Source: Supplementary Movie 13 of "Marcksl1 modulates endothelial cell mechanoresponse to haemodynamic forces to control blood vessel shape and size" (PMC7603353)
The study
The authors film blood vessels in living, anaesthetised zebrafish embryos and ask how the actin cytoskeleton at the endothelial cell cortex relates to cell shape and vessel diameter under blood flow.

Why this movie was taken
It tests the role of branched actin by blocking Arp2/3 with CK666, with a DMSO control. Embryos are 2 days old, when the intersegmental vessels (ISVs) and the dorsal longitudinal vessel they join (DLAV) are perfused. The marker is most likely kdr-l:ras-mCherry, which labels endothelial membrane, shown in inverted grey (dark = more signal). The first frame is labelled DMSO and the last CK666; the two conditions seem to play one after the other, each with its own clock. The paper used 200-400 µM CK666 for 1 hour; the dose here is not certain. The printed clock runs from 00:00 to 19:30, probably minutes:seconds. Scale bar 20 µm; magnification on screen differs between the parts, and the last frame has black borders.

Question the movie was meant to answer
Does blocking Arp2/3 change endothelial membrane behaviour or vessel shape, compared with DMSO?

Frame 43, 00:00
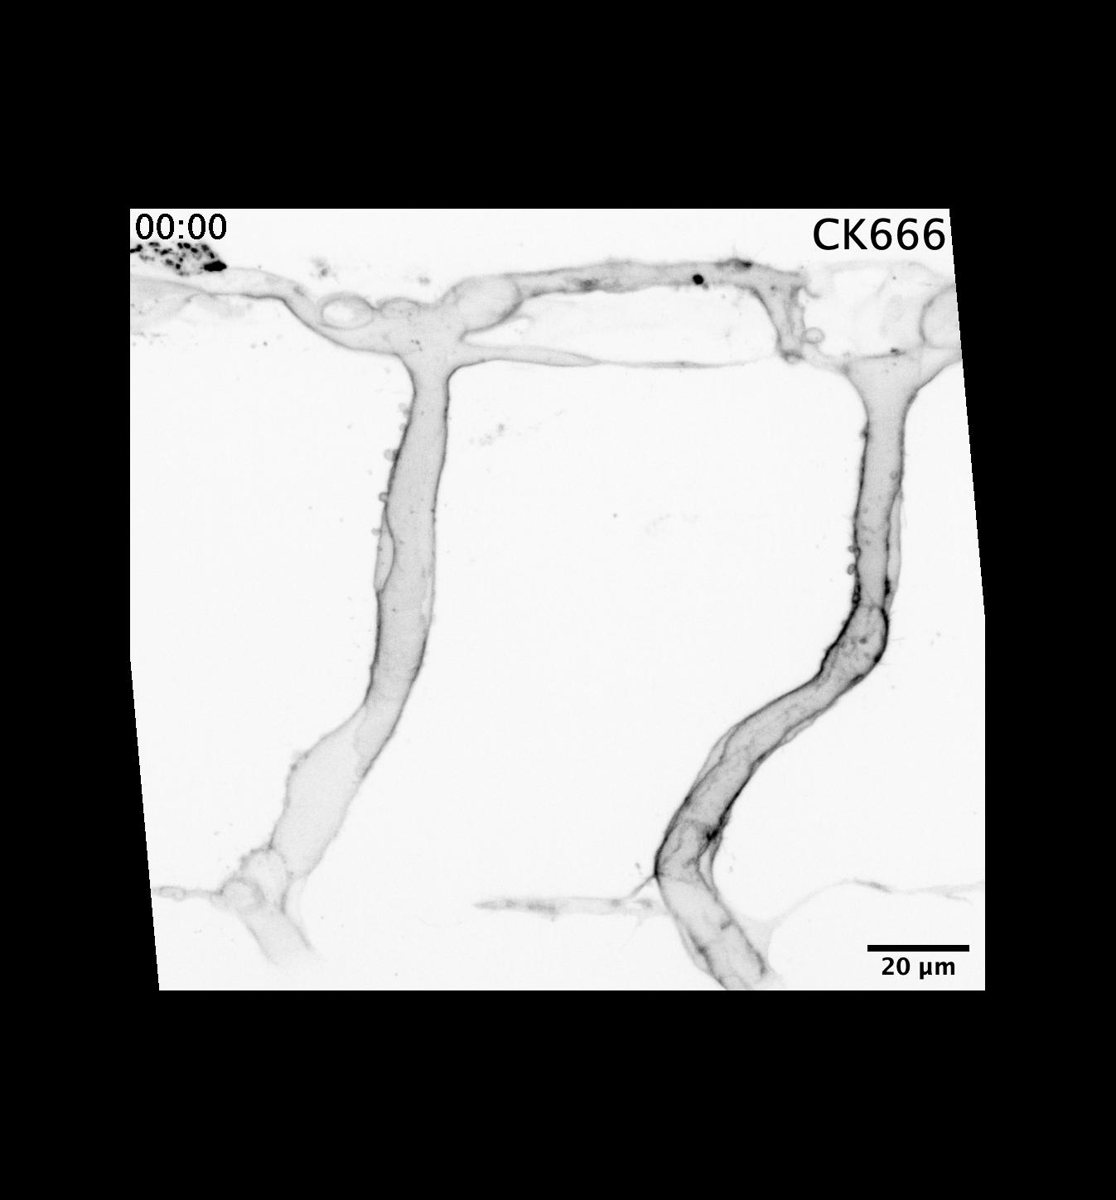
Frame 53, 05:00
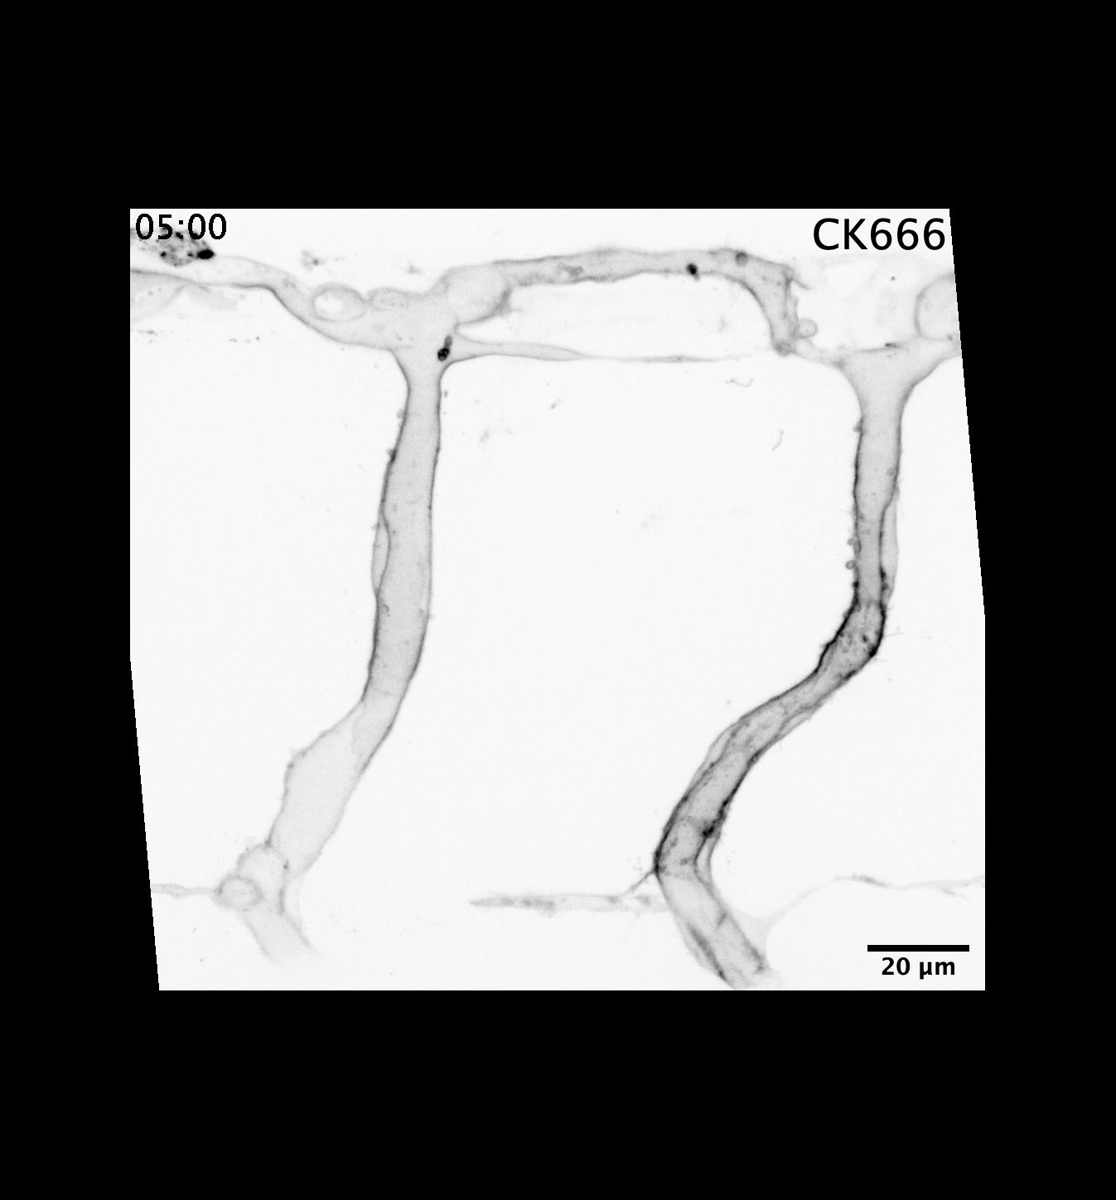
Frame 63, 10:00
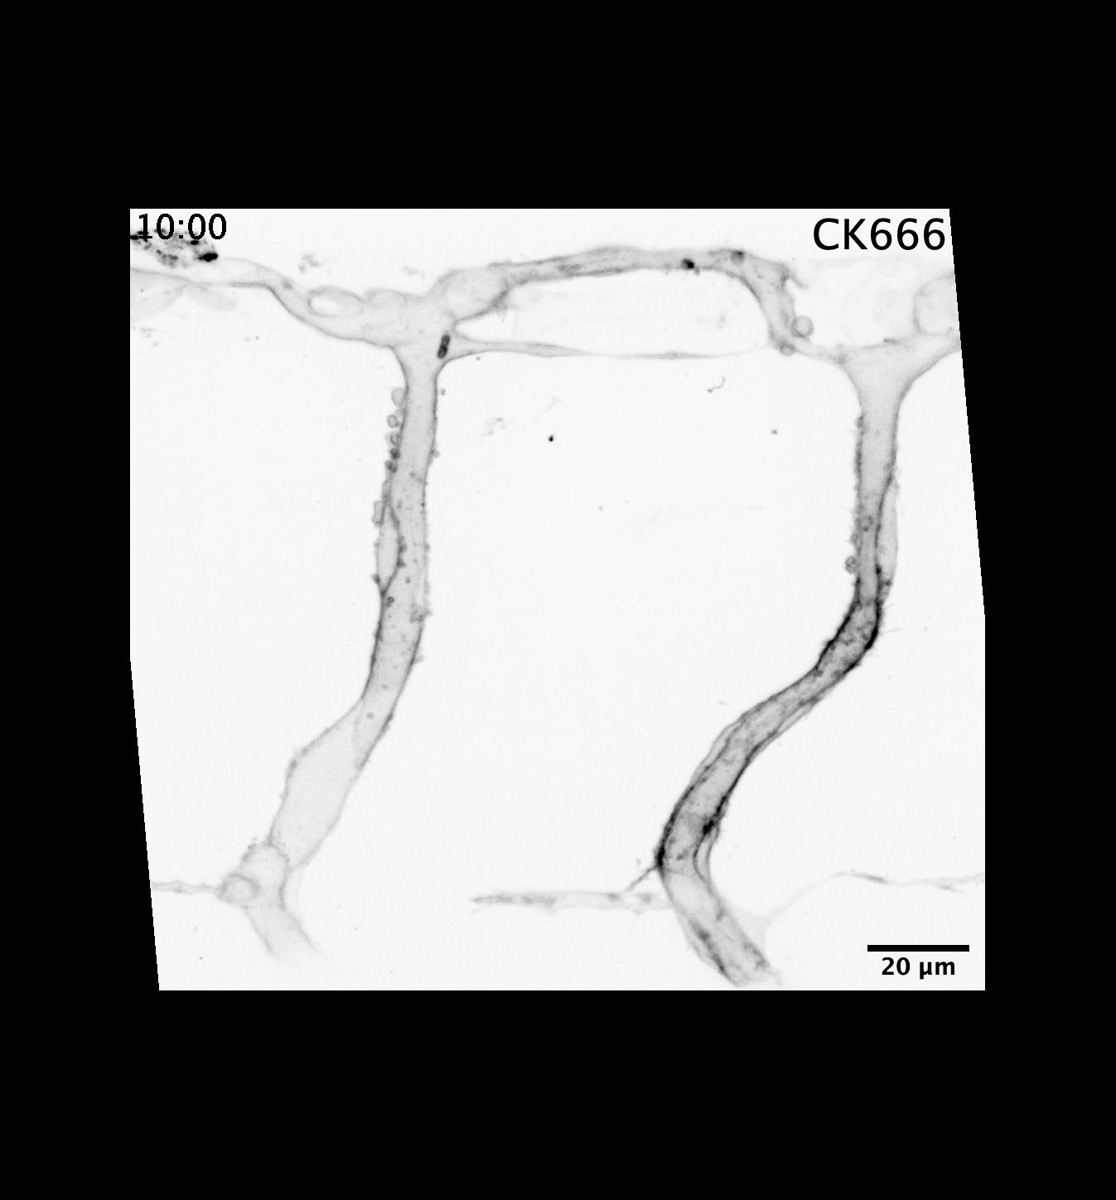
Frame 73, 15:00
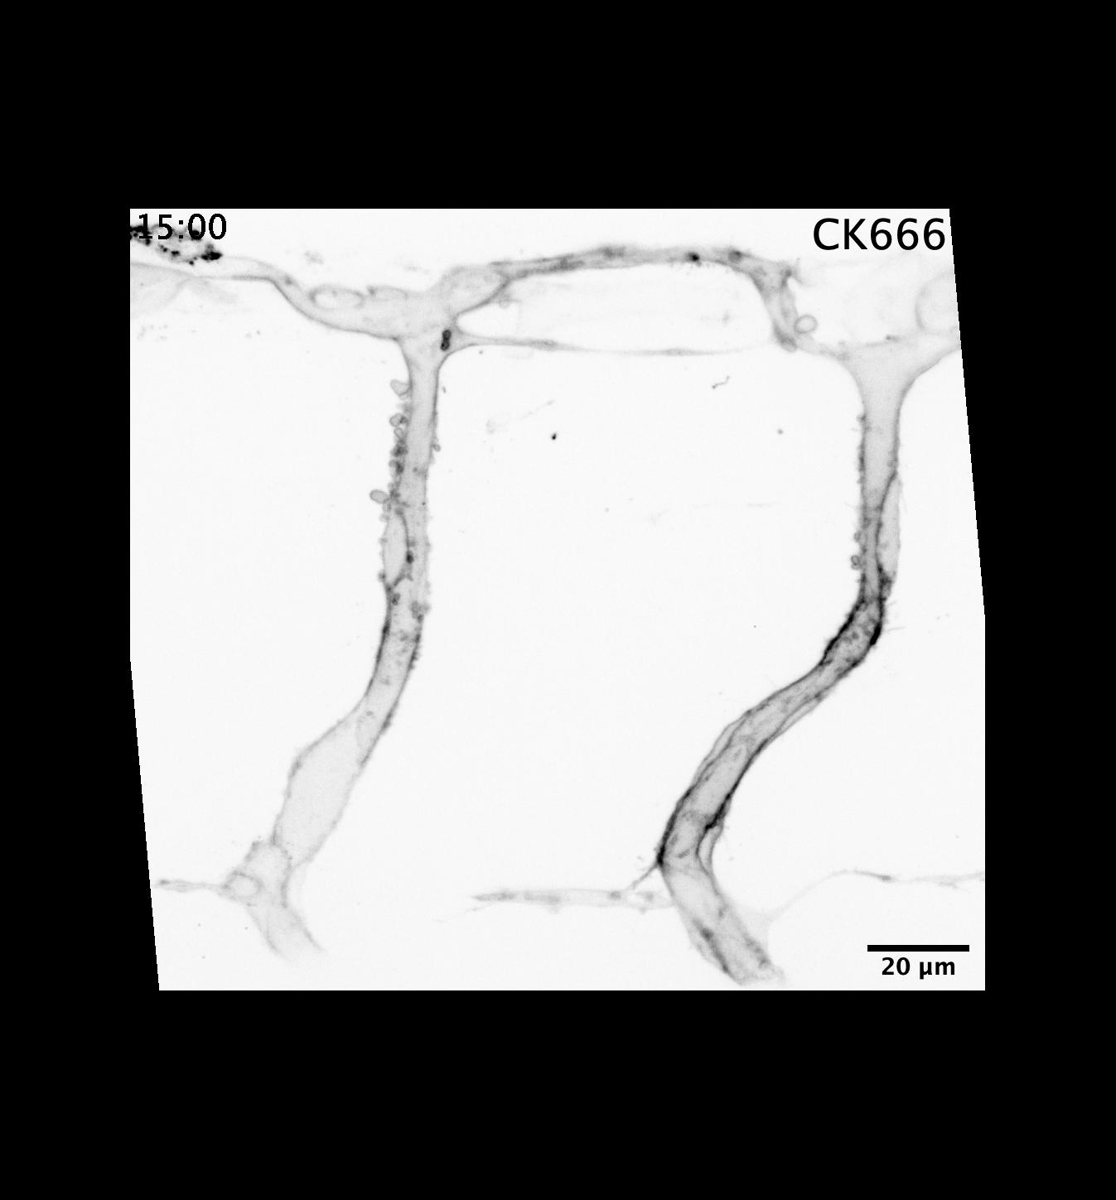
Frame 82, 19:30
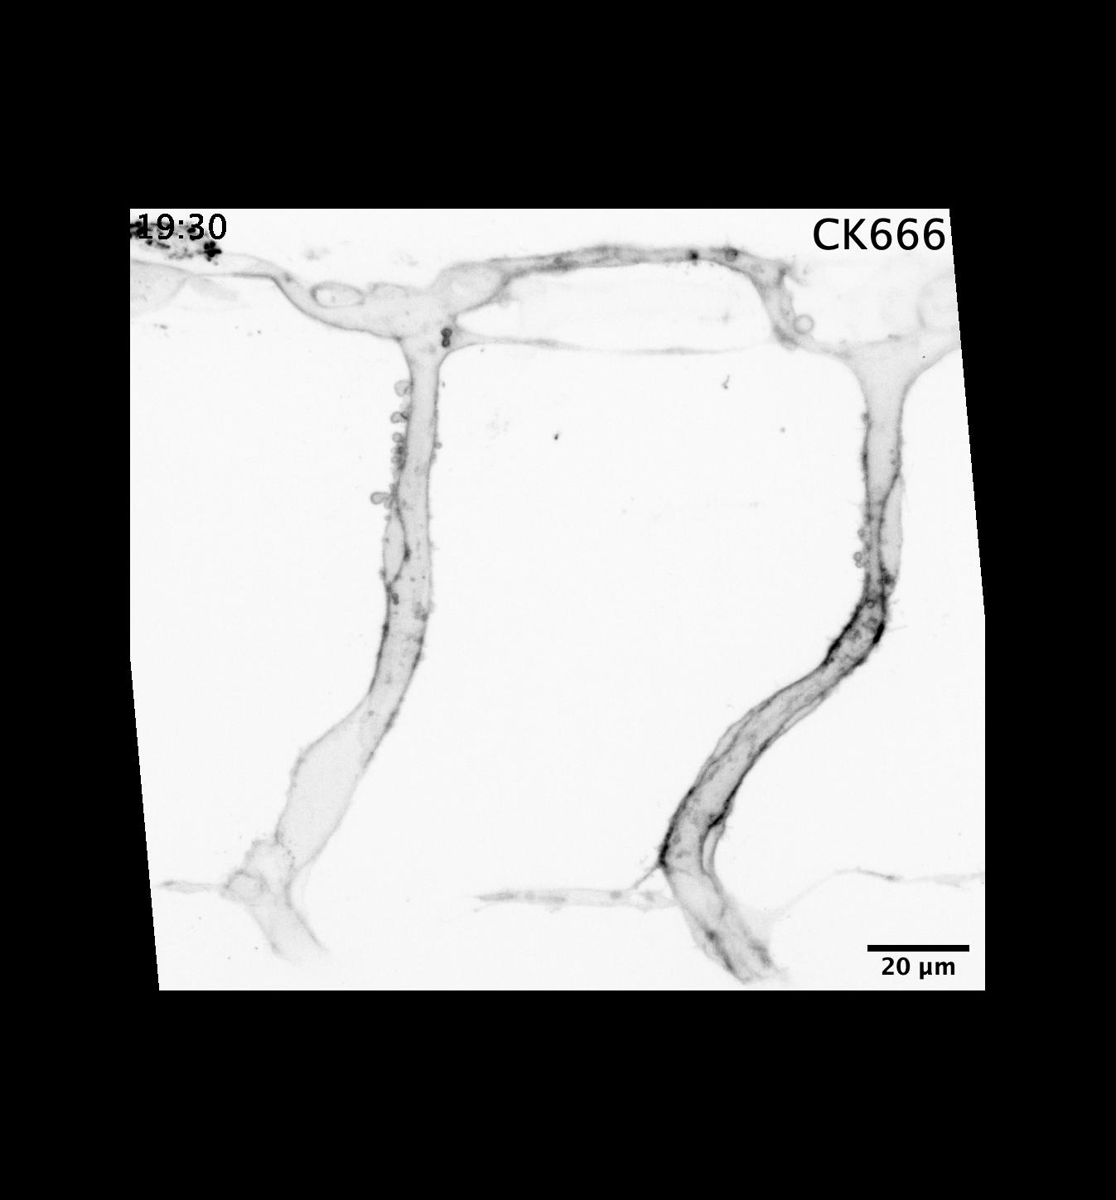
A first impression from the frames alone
Fine membrane buds come and go in step with lumen width, like a reversible store of surplus membrane. Frames show: few buds at 03:30; buds on both sides when the lumen narrows at 04:00; most gone when it recovers by 04:30; a dense crop again after the lasting narrowing at 08:30; the finest lost in the half minute when the lumen partly widens (15:30 to 16:00). Established: blebs elsewhere form by pressure pushing membrane off the cortex, which would not predict buds during deflation unless the cells contract. Inference: shrinking wall area may buckle membrane outward and reinflation takes it back, so part of the apparent blebbing could be passive and secondary to lumen collapse. Contraction-driven blebs remain possible.

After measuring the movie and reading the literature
Vessel-wall buds appear when a vessel suddenly narrows
In one zebrafish embryo treated with an Arp2/3 blocker, all four sudden narrowings of two blood vessels came with a burst of tiny membrane buds on the vessel wall, and the buds receded when the vessel soon re-widened; why this happens is untested.

Cause is untested: this movie has no flow, pressure or myosin signal, its 30 s frames cannot order events, and its DMSO control never narrows (10.96-11.22 um).

What is seen is a burst of membrane buds whenever a CK666-treated vessel suddenly narrows. The left intersegmental vessel goes from 11.1 um and about 10 round spots at 03:30 to 10.2 um and 36 spots one frame later, and is back at 11.0 um and 10 spots by 05:00. At 08:30 it narrows again, lastingly, and 35 spots return. The right vessel dips at its own times, 05:00 and 07:00, and its bud area follows. That makes 4 of 4 abrupt narrowings and 2 of 2 recoveries, in two vessels of one embryo. Because the vessels dip at different times in the same stacks, focus, drift or display scaling cannot explain it.

The reader's phrase "in step with width" goes too far. Both vessels later narrow slowly, and in 2 of 2 the buds do not increase (left 35 to 35 spots; right bud area 229 to 206 px). Early on, left bud area halves at constant width. The spot counter does not support the right vessel, and the step at 16:00 is weak (35 to 30 spots).

Elsewhere support is thin. In Movie 2 one Marcksl1b vessel is smooth when wide and ragged when narrow (r=-0.76), but frame-to-frame bud count barely follows (-0.23) and many protrusions are filopodia. Movie 10 gave mixed signs from an unreliable mask.

I lean towards slack membrane after sudden deflation (0.45). The lost wall, about 166 um2 per membrane, is of the order the new buds could hold; the pocket beside the lumen swells as the lumen narrows while its outer wall stays put; and narrowing is simultaneous along most of each vessel. Contraction that narrows the vessel and drives blebs together (0.35) also fits, and more easily explains why slow narrowing adds no buds.

The paper reports blebbing and unstable diameter under CK666 without relating them in time, and credits blebs to flow because 4X tricaine suppresses them over hours. The nearest known result is in cultured cells, where stretch release passively forms reservoirs that re-stretch flattens (PMC4490354). New here is only the timing in a living vessel. Briefly stopping the heart with 1-5 s imaging of membrane, lumen dye and myosin, with and without CK666, would decide.

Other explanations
1. Actomyosin contraction narrows the vessel and drives blebs together (0.35). For: also gives zero lag and a burst at onset without further buds during slow narrowing; actin and myosin act in bleb retraction in the source. Against: narrowing is simultaneous along most of each vessel and the pocket swells rather than being squeezed. Neither excludes it.

2. Blood-pressure-driven blebs, the paper's reading (0.10 for these bursts). For: 4X tricaine and laser data in Fig. 7; standing buds at full width in both vessels. Against: in 4 of 4 sudden narrowings buds rise as the lumen shrinks. Lumen fluid moving into buds cannot account for the narrowing: about 870 um3 lost against about 80 um3 in 26 buds of 1.8 um (estimate).

3. Drug injury or vessel failure with injury blebs (0.08). For: lasting narrowing late in both vessels. Against: full recovery within a minute at 04:00-05:00.

4. Imaging or segmentation artefact (0.02). Against: asynchrony of the two vessels; separate spot counter on the left; rings visible by eye.

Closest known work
Nearest opened: PMC4490354 (passages). Stretch release in cultured cells makes 0.5-1 um membrane reservoirs passively and almost at once, storing about the lost area; re-stretch flattens them in ATP-depleted cells; active resorption takes about 2 min. Same: fast, reversible, tied to area loss. Different: single adherent cells in a dish. What is left as new: the time relation between sudden vessel narrowing and outward buds in a living, Arp2/3-blocked vessel (4 of 4 events, 1 embryo); the passive mechanism is not shown here.
PMC7603353 (source, opened): blebs and unstable diameter reported separately.
PMC4807848 (abstract only): excess surface of rounded cells stored in bleb-like protrusions.
PMC9944300 (abstract only): pressure-driven inverse blebs in endothelium; opposite cause.
PMC5562711 (abstract only): ROCK-1-linked endothelial blebbing; fits the contractile rival.
Searches covered titles and abstracts of open papers only.

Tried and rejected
Right-ISV spot count: did not corroborate (frame to frame -0.10), counter full of standing spots. DoG peak count: noisier. DMSO left ISV: mask unstable. Movie 2 control: mask flips, redo still drifts; smooth by eye in a check. Movie 10: mixed signs, mask includes junction and side structures, and width jumps at title cards; not a usable test, but not support either. Movie 9: 5-min frames, too slow. Total-signal rise during narrowing (about 6%) not read as membrane mass. First Movie 2 run returned nothing, repeated in a check. Claim that individual buds last 11 min: dropped, position match at frame 74 is inside the null. No test remained that the available data could decide on mechanism.

